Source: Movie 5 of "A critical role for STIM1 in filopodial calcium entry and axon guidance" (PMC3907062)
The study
The authors culture spinal neurons from Xenopus embryos and test what STIM1, a calcium sensor of the endoplasmic reticulum, and the channel TRPC1 do in the growth cone, the motile tip of the axon, and in its thin protrusions, the filopodia.

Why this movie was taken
It shows a growth cone from an embryo injected with mRNA for a dominant-negative mutant of Xenopus STIM1 (XSTIM1-DN), bathed in Modified Ringer saline with 1 mM calcium, without store depletion or added guidance cue. The neuron also expresses Lck-GCaMP3, a calcium indicator tethered to the plasma membrane. Single panel, live fluorescence imaging with a 60X objective, on poly-D-lysine and laminin. Pseudocolour shows indicator intensity: black lowest, through blue, green, yellow and red, to white highest. The caption gives capture every 200 ms over about 7 min; the printed clock runs from 0.0 to 418.6 s, and the file holds fewer distinct frames than that rate implies. No scale bar is visible.

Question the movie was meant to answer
How does the calcium signal behave over time in the filopodia and the rest of a growth cone expressing this STIM1 mutant, in unstimulated conditions?

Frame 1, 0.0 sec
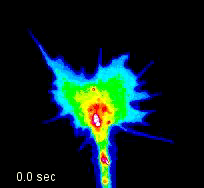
This is the motile tip of a Xenopus spinal axon. The shaft delivers membrane and organelles along microtubules into a thick central domain, which is fringed by thin, actin-rich lamellipodia and filopodia that sample the laminin. In other work on these neurons, brief local calcium transients in filopodia regulate motility and steering. Calcium can enter through plasma-membrane channels or come from the ER. When ER stores fall, STIM1 normally clusters and moves to ER-plasma membrane contacts, where it gates store-operated channels and can engage TRPC1. Here a dominant-negative STIM1 should weaken that coupling, so the test is whether filopodial and wider calcium signals persist at rest, with no store depletion or guidance cue.

At the start the growth cone is spread and well attached, with two broad forward lobes and roughly ten filopodia, the longest at its front flank and near the neck. Lck-GCaMP3 is strongest in the central domain and axon, falling toward the margin and lowest in the filopodia. That gradient probably reflects thickness and membrane content at least as much as calcium. The intense spots near the neck and in the shaft may be indicator-rich membrane organelles. No filopodium stands out as elevated, but one frame gives only a baseline; transients must appear as changes over time.

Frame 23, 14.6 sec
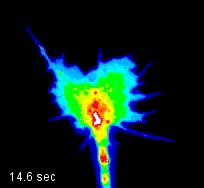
The growth cone is remodelling its actin margin while filopodial calcium stays near baseline. Lamellipodial membrane advances between existing protrusions: the pointed front of one forward lobe fills out into a broad veil, and the cleft between the lobes becomes shallower. Branched-actin assembly probably drives this, with the filopodia serving as scaffolds. A short new spike also appears on the opposite lobe, while the rear filopodium on that side gradually shortens, so protrusion and withdrawal run side by side.

No filopodium shows a clear rise and fall in Lck-GCaMP3. The slightly brighter segment near the base of the longest filopodium is seen only at the end and could be local membrane thickening as easily as calcium. Within the central domain, the foremost intense spot moves toward the neck in steps, back by 4 s, slightly forward by 8 s, then back again. Such back-and-forth stepping suits a membrane organelle carried by motors better than passive retrograde flow. This mutant growth cone can therefore extend veils without an obvious calcium transient, but fifteen seconds is too short to judge transient frequency.

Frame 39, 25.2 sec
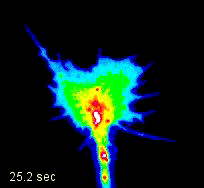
The mutant growth cone keeps redistributing its actin margin without a resolvable filopodial calcium transient. Lamellipodial membrane advances along the flank of one forward lobe and covers the base of its filopodium, while the floor of the cleft fills in. Farther back on that side, the webs around two flank filopodia keep drawing in and expose their shafts. The opposite lobe's thin veil draws back, leaving a small bent protrusion, and a spike lengthens on its side. Local differences in actin assembly, adhesion and retrograde flow could produce this mix.

The brighter segment of the longest filopodium persists, tightens into a bead and shifts slightly toward the base. A membrane swelling carried by rearward flow fits better than a brief calcium transient. The front veils gain a little Lck-GCaMP3 signal, but thickening could explain that as well as a modest calcium rise.

The foremost central spot continues toward the neck until about 18.6 s, then sidesteps and moves forward, which favours an organelle in bidirectional, probably microtubule-based, transport.

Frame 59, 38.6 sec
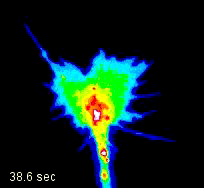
The growth cone is reshaping its forward margin by extending veils along existing filopodia, still without a resolvable filopodial Lck-GCaMP3 transient. Membrane climbs the spike beside the cleft and turns it into a broad-based point, while another veil fills in around the filopodium at that lobe's outer corner. The opposite lobe recovers its lost veil and absorbs the bent protrusion. Between them the cleft floor now retreats, leaving a sharper notch, so its earlier filling was temporary. Probably branched actin assembly wins along the filopodia while retrograde flow wins in the notch.

The foremost central spot advances until about 34.6 s, then turns back, further supporting bidirectional organelle transport. The bright central cluster and two shaft spots edge forward together while the rear filopodia stay put, so microtubule-based transport or bulk forward movement of the axoplasm is likely. The bead on the longest filopodium creeps toward the base without fading, as a membrane swelling would.

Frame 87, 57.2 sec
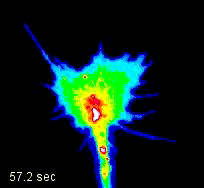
The growth cone is filling its cleft again while one organelle leaves the central domain, and filopodial Lck-GCaMP3 still shows no clear rise and fall. The foremost spot first slips slightly back, then from about 45 s runs obliquely forward, fastest at 48-53 s, before stalling behind the cleft margin. This directed run and stop suggest a vesicle or endosome carried along a microtubule that reaches into the peripheral domain. Its compact, moving signal argues against a local calcium transient. The cleft margin was already advancing before it arrived, so its cargo probably did not start that advance.

The point beside the cleft sprouts a thin filopodium, and spikes emerge from that lobe's front, probably as bundled actin outgrows the veil. The opposite lobe's veil draws back, so remodelling remains local. On the longest filopodium, the bead spreads and dims as it nears the base, consistent with a membrane swelling dispersing, though a slow local calcium decline is not excluded.

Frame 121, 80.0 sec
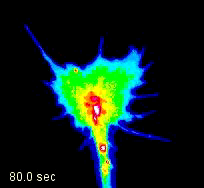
The organelle resumes its run and reaches the cleft margin by about 64 s, then slips slightly back and sidesteps toward the lobe bearing the longest filopodium. A microtubule probing the periphery could carry it there, with retrograde actin flow pushing it back. By 80 s a small veil has advanced beyond it; this timing would permit a membrane contribution but does not show one.

On the opposite lobe, veil fills between two corner spikes and merges them into a broad point, while the filopodium beside the cleft lengthens as the membrane at its base recedes. The shaft spots separate, one edging forward and the other back, favouring independent motor transport over bulk flow. The central cluster also stretches toward the neck, so its changing Lck-GCaMP3 signal probably reflects moving membrane. No filopodium shows a clear calcium transient, although brief ones could fall between frames.

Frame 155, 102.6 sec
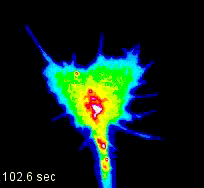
The lobe bearing the longest filopodium is widening. Veil advances along its outer flank and swallows a short side spike, probably by branched actin assembly using that spike as a scaffold. The organelle slips inward at about 84 s, returns to the cleft margin by 88 s, moves along it toward the cleft, then lies inside again by 102.6 s. Meanwhile, the small veil beyond it thins and leaves spikes, one lengthening into a filopodium. Because that veil was transient, it gives little support to local membrane addition by the organelle.

The long rear filopodium shortens at its tip while a brighter bead persists from about 88 s and then spreads toward the base. Membrane bunching during withdrawal fits better than a brief calcium transient, though a slow local rise is possible.

Lck-GCaMP3 signal also expands modestly through the central domain, and a separate spot appears at the front of its bright cluster. Organelle rearrangement could explain the cluster; the broader gain could be thickening or a slow calcium rise.

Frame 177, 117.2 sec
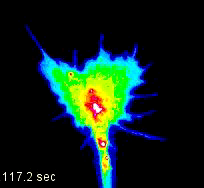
The growth cone is extending veils along existing filopodia on both sides of the cleft. The outer lobe climbs the base of its longest filopodium, absorbing the small spikes beside it, while membrane also rises around the filopodium across the cleft. The notch between them sharpens and the spike at its edge lengthens. At the far corner, the broad point withdraws to leave a single filopodium, so growth stays local and is probably set by the balance of branched-actin assembly and retrograde flow.

The organelle reaches the margin at the spike's base by about 107 s, dims, lingers until 114.6 s, then moves inward and recovers its signal. It therefore did not fuse completely with the plasma membrane; a focus shift could explain the dimming.

The rear filopodium's bead fades by about 109 s and its tip then re-extends slightly. Membrane redistribution fits, though a slow calcium decline remains possible. Central Lck-GCaMP3 stays modestly raised, without a clear further rise or wave.

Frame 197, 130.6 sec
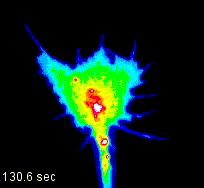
The growth cone is closing its cleft by spreading veil from the lobe across from the longest filopodium. That margin advances to the base of the cleft-edge filopodium, so the notch shifts to the filopodium's other side and becomes shallower. Branched-actin assembly along the existing bundle probably drives this. On the same lobe's far side, a faint arc links the two front filopodia from about 125 s, with a small gap behind it; by 130.6 s dim membrane partly fills the space. It could be a thin veil or a laterally bent filopodium. The corner filopodium meanwhile lengthens.

The organelle sidesteps toward the cleft by about 122.6 s, drops inward quickly between 124 and 125.2 s, then moves slightly forward and pauses. The cleft fills as it leaves, further weakening any case for local membrane delivery.

In the rear filopodium, Lck-GCaMP3 gathers into a small, persistent bead, again more like membrane bunching than a brief calcium transient. The central signal shows no clear new rise.

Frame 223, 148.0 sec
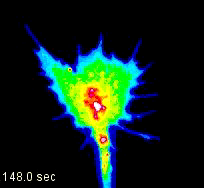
The growth cone is spreading veil along the far side of the cleft-edge filopodium while the cleft floor draws back into a narrow notch, so the earlier closure was again temporary. The organelle returns to the cleft margin by 136 s, moves along it toward the lobe bearing the longest filopodium by 141 s, then lingers. The floor recedes during this visit, adding to the evidence against local membrane delivery.

Across the cleft, the faint arc disappears, and a veil edge with a short spike replaces the gap, which does not settle whether the arc was veil or a bent filopodium. The corner filopodium swings outward, probably as its base is dragged or its tip reattaches.

In the point of veil at the base of the filopodium across the cleft, a small Lck-GCaMP3 spot brightens from about 137 s, shifts slightly inward and vanishes by 146.6 s. It never runs into the shaft. A small organelle passing through or leaving focus could produce it, though a weak local calcium rise is possible.

Lck-GCaMP3 also rises patchily through the front of the central domain from about 139 s. Membrane redistribution or a slow, modest calcium rise could explain this. The rear filopodium shortens as its bead broadens, again suggesting membrane bunching; no filopodial shaft shows a clear calcium transient.

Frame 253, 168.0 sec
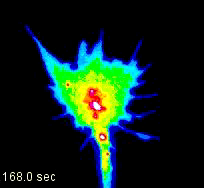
The growth cone is concentrating its forward protrusions around filopodial bundles. Across the cleft, veil first fills the space between two front filopodia by 157 s. It then splits: membrane continues up the cleft-edge filopodium, turning it into a broad finger, while the margin between the two retreats. Branched-actin assembly along the bundles, with withdrawal between them, would produce this pattern. The opposite lobe loses its outer side spikes and tapers smoothly into the longest filopodium, probably because its unsupported flank veil withdraws.

The organelle leaves the cleft margin by 152 s, with its largest inward step first, then drifts more slowly toward the central domain. Retrograde actin flow could carry that slower phase, though motor transport is equally possible. The larger shaft spot edges forward while the smaller one barely moves, again favouring independent transport.

The rear filopodium's bead enlarges and shifts slightly toward its base without fading, so membrane accumulation still fits better than a brief calcium transient. Central Lck-GCaMP3 becomes less patchy and extends slightly forward, without a clear wave.

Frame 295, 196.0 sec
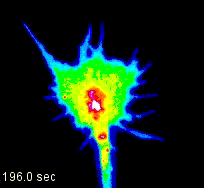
The growth cone is turning a broad finger of veil into a filopodium while veil withdraws around it. The finger lengthens, leans toward its neighbour and by 192 s sprouts a thin tip, probably as bundled actin outgrows the branched network. Membrane between the two recedes into a deep notch, then a faint strand bridges it by 196 s. That resembles the earlier arc with its gap, and could be a thin veil or lateral spike. The cleft floor fills on the finger's other side, and the corner filopodium shortens.

The organelle reaches the outer flank by 173.2 s and shuttles along it. A side filopodium appears nearby by 181.2 s, but proximity does not show a link.

The rear filopodium's bead thins and spreads as its tip re-extends by 196 s, supporting stored membrane being paid out. Lck-GCaMP3 becomes patchily higher toward both lobes, a modest change that could be membrane redistribution or calcium; no filopodium shows a clear transient.

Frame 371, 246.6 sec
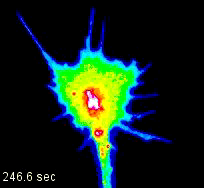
The growth cone is lengthening its filopodia while veil fills the space between them. The strand bridging the two front filopodia is replaced by continuous membrane by 205 s, so it was probably the rim of a spreading veil or a lateral spike that veil then filled behind. The broad finger narrows to a stub as its filopodium extends well forward. The longest filopodium also grows steadily while its broad base thins. Bundled actin is probably outgrowing retrograde flow at these tips, while branched networks spread between the bundles. On the outer flank, the straight filopodium gives way at about 203-207 s to a short, forward-pointing blade slightly nearer the front, which persists past 230 s; a swung filopodium or a replacement would look alike. The corner filopodium shrinks, so protrusion remains selective.

The organelle moves inward by 213 s, outward by 229 s, then inward again, while both shaft spots advance; bidirectional transport therefore continues.

The rear filopodium keeps extending as its bead becomes more compact. Extension without loss of the bead weakens the idea that stored membrane was simply paid out. Central Lck-GCaMP3 becomes smoother, without a wave, and no filopodium shows a resolvable transient, so this outgrowth needs no obvious one, though brief events could be missed.

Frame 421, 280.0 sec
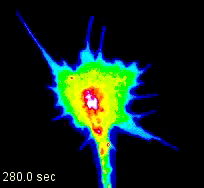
The growth cone is shifting protrusion from its front to its rear flank. From about 258 s the blade around the rear filopodium's bead broadens. By 269 s veil fills the gap between blade and body, forming a wedge while the filopodium's tip keeps extending. The bead is absorbed rather than fading, so it was probably a small actin-rich veil or membrane swelling along the shaft, not a calcium transient. Lck-GCaMP3 rises at the wedge's base as it fills, as thickening would produce, though a modest local calcium rise is possible.

At the front, veil between the paired filopodia withdraws into a notch by 264 s, and both filopodia shorten, mostly after 269 s, probably because retrograde flow now outpaces tip assembly. The longest filopodium holds its length.

The organelle advances into the outer lobe in steps with brief reversals, the largest after 274.6 s. Faint spots also appear between the central cluster and the neck, probably rearranging organelles. No calcium wave or clear filopodial transient accompanies this switch.

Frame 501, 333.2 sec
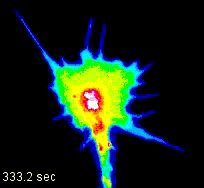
The growth cone is filling its cleft again while recalling its roaming organelle, and filopodial Lck-GCaMP3 still shows no clear rise and fall. The notch persists until about 314.6 s, then veil levels it by 325 s, probably through branched-actin assembly. The front filopodium beyond the cleft-edge one shortens until about 298 s, then re-extends through 320 s, while its neighbour holds, so tip assembly is probably set filopodium by filopodium. The organelle lingers in the outer lobe until about 306.6 s, sidesteps inward, then moves steadily toward the axon by 333.2 s. The cleft therefore fills as it departs, again offering no support for local membrane delivery. Its retreat could reflect motor transport or retrograde flow.

The rear wedge thins, mostly from about 306 s, while its filopodium lengthens late, mainly after 325 s, so the flank veil was temporary and bundled actin now dominates there.

The neck spot edges forward, dims and stretches toward the central cluster, whose front brightens and consolidates by 325 s and keeps brightening to 333 s. Organelles gathering or overlapping would explain this, though a local calcium rise is possible. The surrounding central signal becomes smoother, without a wave.

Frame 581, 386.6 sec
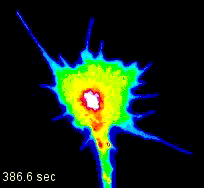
The growth cone is exchanging one filopodium for others, still without a resolvable filopodial calcium transient. The front filopodium beyond the cleft-edge one withdraws, fastest at 341-352 s, to about half its length, while its neighbour holds. Such independence suggests control at each tip or base, where actin assembly balances retrograde flow. The rear filopodium extends, mostly at 352-373 s, as its flank veil keeps thinning. A spike lengthens into a filopodium on the outer flank, and another grows beside the longest filopodium's base, both mainly after 368 s. None of these extensions or withdrawals carries a visible rise and fall in Lck-GCaMP3, though brief events could be missed.

The roaming organelle no longer heads steadily for the axon: it moves in and out beside the central cluster, slips rearward by 368 s, then cannot be told apart by 378.6 s. Joining the cluster, dimming or leaving focus could each explain this. The cluster's separate bright parts fill in to a single mass, and its most intense core grows mostly before 345 s and then holds. It brightens as it merges rather than simply shrinking, as gathering organelles would produce, though a local calcium contribution cannot be excluded. The surrounding Lck-GCaMP3 signal shows no wave.

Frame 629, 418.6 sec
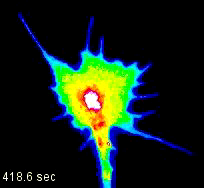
The growth cone is taking back both of its newest protrusions in different ways. The outer-flank filopodium withdraws to a nub, mostly between 392 and 408 s, probably as retrograde flow outpaces tip assembly. The spike beside the longest filopodium converges on that shaft, and veil fills between them by 413 s, leaving a smooth web; branched actin probably spread between the two bundles. The longest filopodium's tip shortens slightly while the half-withdrawn front filopodium re-extends, mainly after 402 s. Meanwhile the cleft beside the web deepens again, with its steepest change early.

Lck-GCaMP3 shows no clear rise and fall in any of these filopodia. The central cluster stays compact, and the flickering spots behind it fit shifting organelles better than a calcium wave.

Over seven minutes this mutant growth cone therefore remodels vigorously, and its only brief local signal is one small spot at a filopodium's base at 137-145 s. No filopodial shaft shows a resolvable transient, as weakened STIM1 coupling could produce. A single cell cannot assign that quiet to the mutant, and sub-second or weak events could still be missed.

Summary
A growth cone explores by balancing actin assembly and adhesion against retrograde flow, while microtubules deliver organelles to its central domain. In other work, filopodial calcium transients tune this balance, and STIM1 moves to the plasma membrane after ER store depletion, where it binds Orai and TRPC proteins (PMC2734570). Over 418.6 s, this STIM1-mutant growth cone stayed attached and its neck barely advanced, but its margin remodelled continually. Veils filled and left the cleft repeatedly (57–148 s, 314–325 s, 392–418 s). The front filopodia extended by 246.6 s, then partly withdrew. The rear filopodium's bead became a flank veil around 258–269 s; the veil later thinned as the filopodium lengthened. An indicator-bright spot, probably a membrane organelle, toured the periphery from about 45 s and became indistinguishable near the central cluster by 378.6 s. That cluster moved forward, merged into one mass and brightened, most steeply at 305–345 s. Lck-GCaMP3 signal spread slowly through the central domain, without a visible wave, while no filopodial shaft showed a resolvable transient.

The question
Largely answered for this cell. No filopodial shaft showed a brief rise and fall, even during extension (196–246.6 s, 352–373 s) or withdrawal (341–352 s, 392–408 s). The one brief local signal was a small spot in the veil at a filopodium's base (137–145 s), which could be an organelle or a weak calcium rise. The rear bead persisted or moved with membrane, which fits swelling. The paper's control movie in the same saline (Movie 4) shows what was absent: bright transients or bouts lasting about 3–12 s along much of a filopodium, for example at 24–27, 259–263, 307–319 and 396–400 s. Events of that size and length would not fall between the frames here, so the contrast fits impaired STIM1 function. It remains one cell against one, and weaker or sub-second events could be missed.

Slow signal did change. The central domain gained signal throughout, and flank filopodia that did not lengthen first dimmed, then brightened modestly from about 160 s. Thickening of the body alone would not explain the filopodia; indicator build-up, focus or a slow calcium rise could. The control's centre and some filopodia also brightened late, so this drift is not specific to the mutant.

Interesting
1. The central cluster moves forward (0.0 to 418.6 s) while the neck stays put, and the shaft spots advance with it, all slowing over time. Despite short spells of independent motion, this shared drift suggests that bulk axoplasm is pushing into the growth cone ahead of axon advance. The movement is clear; its meaning is uncertain. Test by imaging labelled ER, endosomes and microtubules, then following later advance.

2. The roaming spot repeatedly reverses and visits margins, yet veils often grow after it leaves. It may be an endosome sampling the periphery on dynamic microtubules rather than supplying local membrane. I am fairly confident of bidirectional transport, but not of its identity. Test with endosome and microtubule markers, low-dose nocodazole and an exocytosis reporter.

3. Several flank filopodia opposite the longest filopodium keep nearly the same positions from 57.2 to 418.6 s while the front remodels. Stronger adhesion or slower actin turnover could stabilise them. The persistence is clear; the cause is a guess. Test by imaging paxillin and actin flow, and by varying laminin, with control cells alongside.

